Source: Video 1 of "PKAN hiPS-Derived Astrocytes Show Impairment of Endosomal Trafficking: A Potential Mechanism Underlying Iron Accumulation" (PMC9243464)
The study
The authors use astrocytes derived from human induced pluripotent stem cells of controls and of patients with PKAN (PANK2 mutations, a brain iron accumulation disease), and examine transferrin uptake and endosome trafficking, with and without CoA or 4-PBA treatment.

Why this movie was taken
It is an example of the single-endosome tracking used to classify motion. Live 50-60 day astrocytes express SynaptoZip, a modified VAMP2 that captures the fluorescent peptide Synbond when a vesicle opens to the outside. Cells were pulsed for 5 min with 5 nM Synbond (Alexa-647), washed and filmed (60x oil, deconvolved). Grey signal should be Synbond; the magenta circle and line presumably mark the tracked endosome and its path. Single panel, small crop. Whether the cell is control or PKAN, and treated or not, is not stated. The printed clock runs 0.00 to 9.56 s over 240 frames (about 0.04 s each; the methods say 20 frames per second). Scale bar 1 µm.

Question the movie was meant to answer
How does a single Synbond-labelled endosome move over several seconds, and what type of motion does its path show?

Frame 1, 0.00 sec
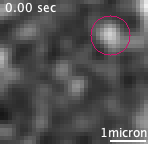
This is a patch of astrocyte about 4 µm wide, in which membrane carriers cycle between the cell surface and the interior. VAMP2, a SNARE on the vesicle membrane, drives fusion with the plasma membrane. In SynaptoZip its lumenal end carries a bait that faces outside only while the vesicle is open, so Synbond binds there and is carried inward when the membrane is retrieved by endocytosis. After a 5 min pulse and wash, the puncta are therefore probably mostly recently formed endosomes, though some Synbond could still sit at the surface.

In cells generally, such endosomes are pulled along microtubules by kinesins and dynein, held by tethers or the actin meshwork, or left to jostle in crowded cytoplasm. These give directed, confined or diffusive paths, which the tracking is meant to tell apart. PKAN matters because PANK2 starts CoA synthesis, and CoA supplies the acyl groups for lipids and protein palmitoylation, which endosome traffic, including that of the transferrin receptor, may need.

At time zero the circled endosome is a compact, bright punctum, about half a micron across as blurred by optics, so its true size is unresolved. Dimmer neighbours, including a close pair, suggest uneven Synbond load or depth. One frame cannot show whether any is moving.

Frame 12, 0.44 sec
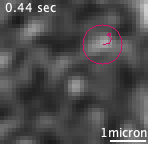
The tracked endosome stays almost in place for about 0.3 s, its path coiling within less than 0.1 µm, then shifts roughly 0.3 µm by 0.44 s along a curved hook. The brighter member of the close pair hardly moves meanwhile, so the shift is local rather than drift of the cell or stage. The early jitter fits an endosome held by a tether or caged in crowded cytoplasm, although localization error could account for much of it.

The later shift might be release from that hold, a brief motor pull along a microtubule, or a chance diffusive excursion. The punctum has also dimmed and stretched along its last direction of travel, so part of the jump may come from a shape change, blur during motion or overlap with a neighbouring carrier moving the fitted centre. A single bent step of this size cannot yet establish directed transport; that would need sustained displacement in one direction.

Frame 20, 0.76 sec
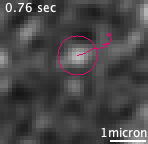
The endosome switches from a local pause to a directed-looking run, probably a motor-driven burst along a microtubule. From 0.44 to about 0.60 s it backtracks by roughly 0.15 µm and hovers near the end of its earlier hook. It then covers about 0.75 µm by 0.76 s on a nearly straight path. It advances in the same direction at each step and stays bright, while the nearby punctum just ahead of it barely shifts, so cell drift or a tracker hop is unlikely.

The printed clock gives 4–5 µm/s, or nearer 4 µm/s at the stated frame rate. That is fast for the roughly 1–2 µm/s typical of kinesin or dynein, though brief faster bursts are known in other cells. Without visible microtubules, the motor and polarity stay unknown, and a flick of the filament itself could contribute.

The stretching at 0.44 s was transient: the punctum is compact by 0.56 s, and the backtracking makes the hook's last leg weak evidence for transport.

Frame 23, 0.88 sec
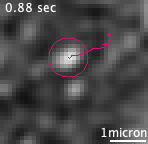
The endosome's run is ending: it slows sharply and nearly stops, as if its motors had let go or met an obstacle. It advances about 0.17 µm in the first 0.04 s, still near its earlier speed, then less than 0.1 µm, then about 0.04 µm, where its path kinks into a small V. The neighbour beside it hardly moves, so the braking belongs to the endosome. The whole burst carried it about 1 µm in under 0.3 s.

Motor detachment, a microtubule crossing, recapture by a tether or an opposing motor could each cause this. Contact with another carrier is also possible, because a faint shoulder lies ahead of the endosome at 0.76 s, the signal spreads that way and dims at 0.80 s, then becomes compact and brightest by 0.88 s. That would fit overlap or docking, but refocusing explains it equally well, and fusion cannot be inferred. Whether this is a pause or renewed confinement needs more time.

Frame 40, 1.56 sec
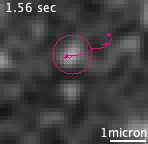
The endosome's run gives way to renewed local confinement, so the braking was the start of a pause of at least 0.7 s. The endosome creeps about 0.15 µm further forward by 1.20 s, then turns back, and most of its path folds into a knot less than 0.2 µm wide. By 1.56 s it has slipped back about 0.2 µm, roughly along the track it came in on. The neighbour beside it also wanders 0.1–0.2 µm, ending in nearly the opposite direction, so this is independent jostling rather than shared drift.

This fits an endosome caged by cytoskeleton, tethered, or still on a microtubule with motors inactive or opposed. The final slip could be a weak reverse pull, elastic recoil or simply diffusion; one short step cannot tell.

The endosome also dims and looks blurrier by 1.44 s, so its brightness peak at 0.88 s was transient. That favours refocusing or brief overlap over a lasting merger, although bleaching or a move in depth could contribute to the dimming.

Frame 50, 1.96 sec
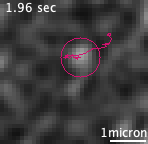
The endosome keeps drifting back the way it came, about 0.25 µm more in 0.4 s, so the slip seen at 1.56 s was the start of a slow reversal. It now sits roughly 0.45 µm behind its furthest point, which argues against the fixed cage under 0.2 µm suggested earlier.

The return averages only about 0.6 µm/s and is uneven: most of it comes in a small step by 1.68 s, then a near stall, then another advance by 1.96 s. Its path stays close to the incoming run, as expected if the endosome is still on, or beside, the same microtubule. Opposing motors pulling weakly, diffusion along the filament, or elastic recoil could each explain it.

Around 1.76 s the endosome's Synbond signal dims and spreads backward, so tubulation, defocus or an overlapping carrier may have biased individual steps. By 1.96 s it is compact again and its bright core has moved, so the net shift is real. The nearest neighbour jitters only about 0.1 µm, too little for shared drift to explain all of it.

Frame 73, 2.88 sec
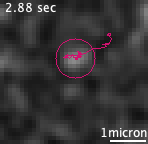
The slow reversal stalls, and the endosome settles into a second, roughly confined phase. Over 0.9 s it wanders within about 0.2 µm, sideways as well as along its track, and ends about 0.15 µm back toward its furthest point, still some 0.3 µm short of it. Sustained reverse transport is therefore less likely. Settling after elastic recoil, a loose tether, a crowded pocket of cytoplasm, or a microtubule-bound endosome with idle or opposed motors would all fit, and the sideways motion could come from the tether or filament flexing.

The endosome's Synbond signal drops by roughly 40% between about 2.52 and 2.64 s and has partly recovered by 2.72 s. Bleaching or lasting cargo loss cannot explain a dip that recovers, so the endosome may have moved briefly in depth, though the neighbouring punctum also dims by 2.64 s and noise or a small focus change may contribute. The largest sideways excursion, at 2.48 s, comes while the endosome is still bright, so it is probably real. The neighbour also shifts slightly in a similar direction between 2.56 and 2.88 s, so a little of the final displacement may be shared drift.

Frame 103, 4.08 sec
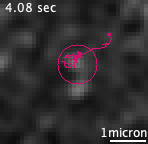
The endosome stays confined but ranges over a larger pocket, about 0.45 by 0.35 µm, and ends only about 0.2 µm from where it began. After a near pause to 3.08 s it moves about 0.35 µm forward by 3.28 s, returning nearly to its furthest point but about 0.1 µm beside its earlier path. It then loops sideways and back by 3.68 s, and shifts sideways again by 4.08 s. The neighbour beside it drifts only about 0.15 µm, so shared drift cannot explain the loop.

The forward step, nearly 2 µm/s, could be motor-driven, but its quick reversal and the sideways return fit a loose tether, a flexing microtubule or diffusion in a crowded pocket better than transport. The 0.2 µm confinement I gave at 2.88 s was too tight.

At 4.08 s the endosome is dim and a faint bridge of Synbond signal reaches the neighbour. This could be a tubule, overlap or noise, and it makes the last shift unreliable; fusion cannot be inferred.

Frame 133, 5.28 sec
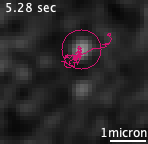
The endosome is still confined, but it swings across its pocket, at a steep angle to the earlier run, instead of resuming transport. Its displaced position at 4.08 s lasts a single time point, and by 4.16 s it is back near the pocket's middle. From 4.20 s it shifts about 0.35 µm sideways by 4.48 s, crossing its old track, then springs back nearly 0.3 µm by 4.68 s, most of it in about 0.1 s. It then returns about 0.2 µm and wobbles by about 0.1 µm. The neighbour moves only about 0.1 µm each way, partly in the same directions, so shared drift explains only some of this.

The outward speed, roughly 1.2 µm/s, is motor-like, but motion across the track with a faster return suggests an elastic tether or flexing microtubule; transfer to a crossing filament, or diffusion, is also possible. The pocket now spans about 0.6 µm each way, larger than I gave at 4.08 s.

The endosome's Synbond signal is compact and bright by 4.48 s, when the swing is at its furthest, so this excursion is well supported. No bridge to the neighbour remains, so the earlier bridge was probably overlap or noise, although a short-lived tubule remains possible.

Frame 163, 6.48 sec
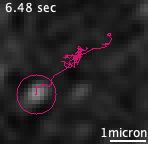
The endosome breaks out of its pocket in a second fast burst, so the long confinement was a pause between runs rather than permanent capture. It wanders about 0.15 µm to 5.48 s, then drifts 0.3 µm back toward the pocket's middle by 5.68 s. In the next 0.2 s it covers about 1 µm, roughly 5 µm/s by the printed clock, as fast as the first run but on a heading turned by some 20–30°. The vacated spot is empty and the neighbour barely moves, which argues against a tracker hop or drift.

Two fast, nearly straight bursts with the same general sense make motor transport more likely, along one curved microtubule or two filaments at an angle, with any tether released or overpowered. Rapid filament sliding could still contribute.

The path turns more steeply as the burst ends. The endosome then slows to about 1.5 µm/s and then to 1 µm/s or less, with sharp bends, perhaps at an obstacle or filament crossing. Its Synbond signal, diffuse at 5.84–5.88 s, is soon compact again. The overall pattern is intermittent transport: run, confined pause, run.

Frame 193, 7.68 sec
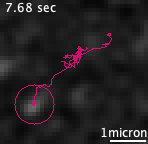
The endosome's second run has ended in a new pause, and for now it is held more tightly than before. It finishes the slowing leg with about 0.2 µm by 6.68 s, close to 1 µm/s. Over the next second it creeps only about 0.1 µm, leaving a dense knot under 0.15 µm across, whereas the earlier pocket grew to about 0.6 µm over several seconds. The neighbour shifts about 0.1 µm in a similar direction, so the creep may be shared drift.

Such small jitter approaches localization error, so the endosome could be almost immobile: docked on a stiff filament, tethered, or wedged at a microtubule crossing with its motors idle or opposed. The bend before this stop makes a crossing plausible but unproven.

The endosome's Synbond signal is dimmer and often elongated, ending as a brighter core with a faint shoulder. A tubule or overlapping carrier could do this, but the neighbour also elongates at times, so noise or optics may contribute. Run, pause, run, pause strengthens the case for intermittent transport.

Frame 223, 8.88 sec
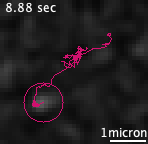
The endosome stays pinned for about another second, then begins to shift out of its tight hold. Until 8.68 s it jitters within roughly 0.1 µm with no net progress, extending this second pause to nearly 2 s. By 8.88 s it has moved about 0.25 µm, sideways to its last leg and partly back against the run's overall heading. The exit is halting: its Synbond signal stretches toward the new side at 8.80 s, sits back at the hold at 8.84 s, and then shifts about 0.2 µm by 8.88 s.

A loosened tether, a flexing microtubule, a weak reverse pull or a switch to a crossing filament would each fit, and the false start suits a hold that yields under intermittent pulling. One short step is not yet a third run, and its speed means little because the signal stretches along it, so the fitted centre may exaggerate it. The trailing edge also advances, suggesting some real movement. The neighbour used to check for drift has faded, so shared drift is harder to exclude here.

The shoulder seen at 7.68 s comes and goes, making a stable attached tubule less likely than noise or brief overlap.

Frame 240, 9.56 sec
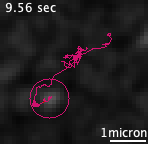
The endosome shifts a little further out of its tight hold and stalls again, so the step at 8.88 s did not become a third run. It hovers within about 0.1 µm until 9.12 s, hops nearly 0.2 µm by 9.20 s, then jitters over less than 0.1 µm to the end. It finishes roughly 0.4 µm from the knot and its Synbond core has moved too, so the displacement is real rather than just stretching. One punctum at the edge of the view drifts partly the same way, but another at the opposite edge shows no matching drift, so shared drift is at most part of it. A yielding tether, flexing filament or brief reverse pull would each fit.

Over the whole track the endosome travels about 2.4 µm net in 9.6 s, much of it in two short bursts of the same general sense, some 20–30° apart in heading and separated by nearly 5 s of loose confinement. That is best read as intermittent, probably microtubule-based transport; a single whole-track label would blend the two states. One endosome from a cell of unstated genotype says nothing about PKAN.

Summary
VAMP2 cycles between the astrocyte's surface and interior. SynaptoZip's bait binds Synbond while exposed outside, so endocytosis labels the carrier, here probably a recently formed endosome. The endosome alternates between being held and being moved. It jitters within 0.1 µm until about 0.3 s, hooks aside, then runs about 1 µm from 0.60 to 0.88 s. It brakes, slips back, and stays loosely confined until about 5.7 s, in a pocket that grows to about 0.6 µm. A second run covers about 1 µm by 5.88 s, in the same general sense but turned by some 20–30°, then slows along a bent path. A tighter pause holds it within about 0.15 µm from 6.7 to 8.7 s, before it shifts about 0.4 µm partly backward and stalls. Net displacement is about 2.4 µm. Motors on microtubules probably drive the runs, while tethers, crowding or opposed motors could explain the pauses; none of these is visible. Synbond signal dims throughout the field, probably by bleaching, but the endosome fades no more than its surroundings and its position scatters little in the late hold.

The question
The endosome moves intermittently: two short, directed-looking runs separated by confined phases, rather than steady transport or simple diffusion. Frames at 0.60–0.88 s and 5.68–5.88 s show the runs; 0.88–5.68 s shows loose confinement and 6.68–8.68 s the tightest hold. For the whole track, mean-square displacement grows as time to the power of about 1.4 over lags up to 1 s and 1.2 up to 2.4 s, where 1 is free diffusion and 2 is straight transport. That value averages two states: near 2 in the runs, about 0.8 in the loose pocket and 0.2–0.3 in the tight hold. Shuffling the order of the track's own steps almost never gives a displacement as large as either burst, so the bursts are unlikely to be chance. The paper's companion movie, labelled directed, differs clearly: its endosome goes about 5.5 µm in 1.8 s, mostly at 3–4 µm/s, with an exponent of 1.9. This track is therefore best called mixed; I did not see the authors' label for it. Localization error may account for much of the smallest jitter, and depth changes or overlapping carriers may distort single steps. One endosome from a cell of unstated genotype and treatment cannot show any effect of PKAN, CoA or 4-PBA.

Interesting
First, both bursts reach about 4–5 µm/s by the clock (about 4 at 20 frames per second). This is faster than typical single-motor transport but not exceptional for endosomes: in HeLa cells, Rab5 early endosomes make dynein-dependent bursts at up to about 8 µm/s, and those peak speeds survive a 50-fold loss of dynein, so large motor teams need not be the reason [PMC3167862]. In axons, recycling vesicles can also make roughly 1 µm bouts on actin, but mostly below 1.5 µm/s, and the faster VAMP2 movements there need microtubules [PMC7578807]. The displacement is fairly certain, the cause is not. Filming labelled microtubules with the endosome, then acutely inhibiting dynein or depolymerizing microtubules, would separate motor runs from filament sliding.

Second, during the first pause the endosome swings about 0.35 µm across its earlier path and springs back faster than it went out (4.20–4.68 s), suggesting an elastic tether or flexing filament. The excursion is moderately certain because the endosome is bright at its furthest point; the elastic cause is a guess. Faster three-dimensional tracking with labelled microtubules and actin, with and without actin disruption, would test it.

Third, the second hold, following a bend, is tighter than the first, perhaps at a filament crossing or organelle contact. The tightness is moderately certain, the site a guess. Super-resolved microtubules and an ER marker at the stop, with fixed-cell tracks to measure localization error, would test it.

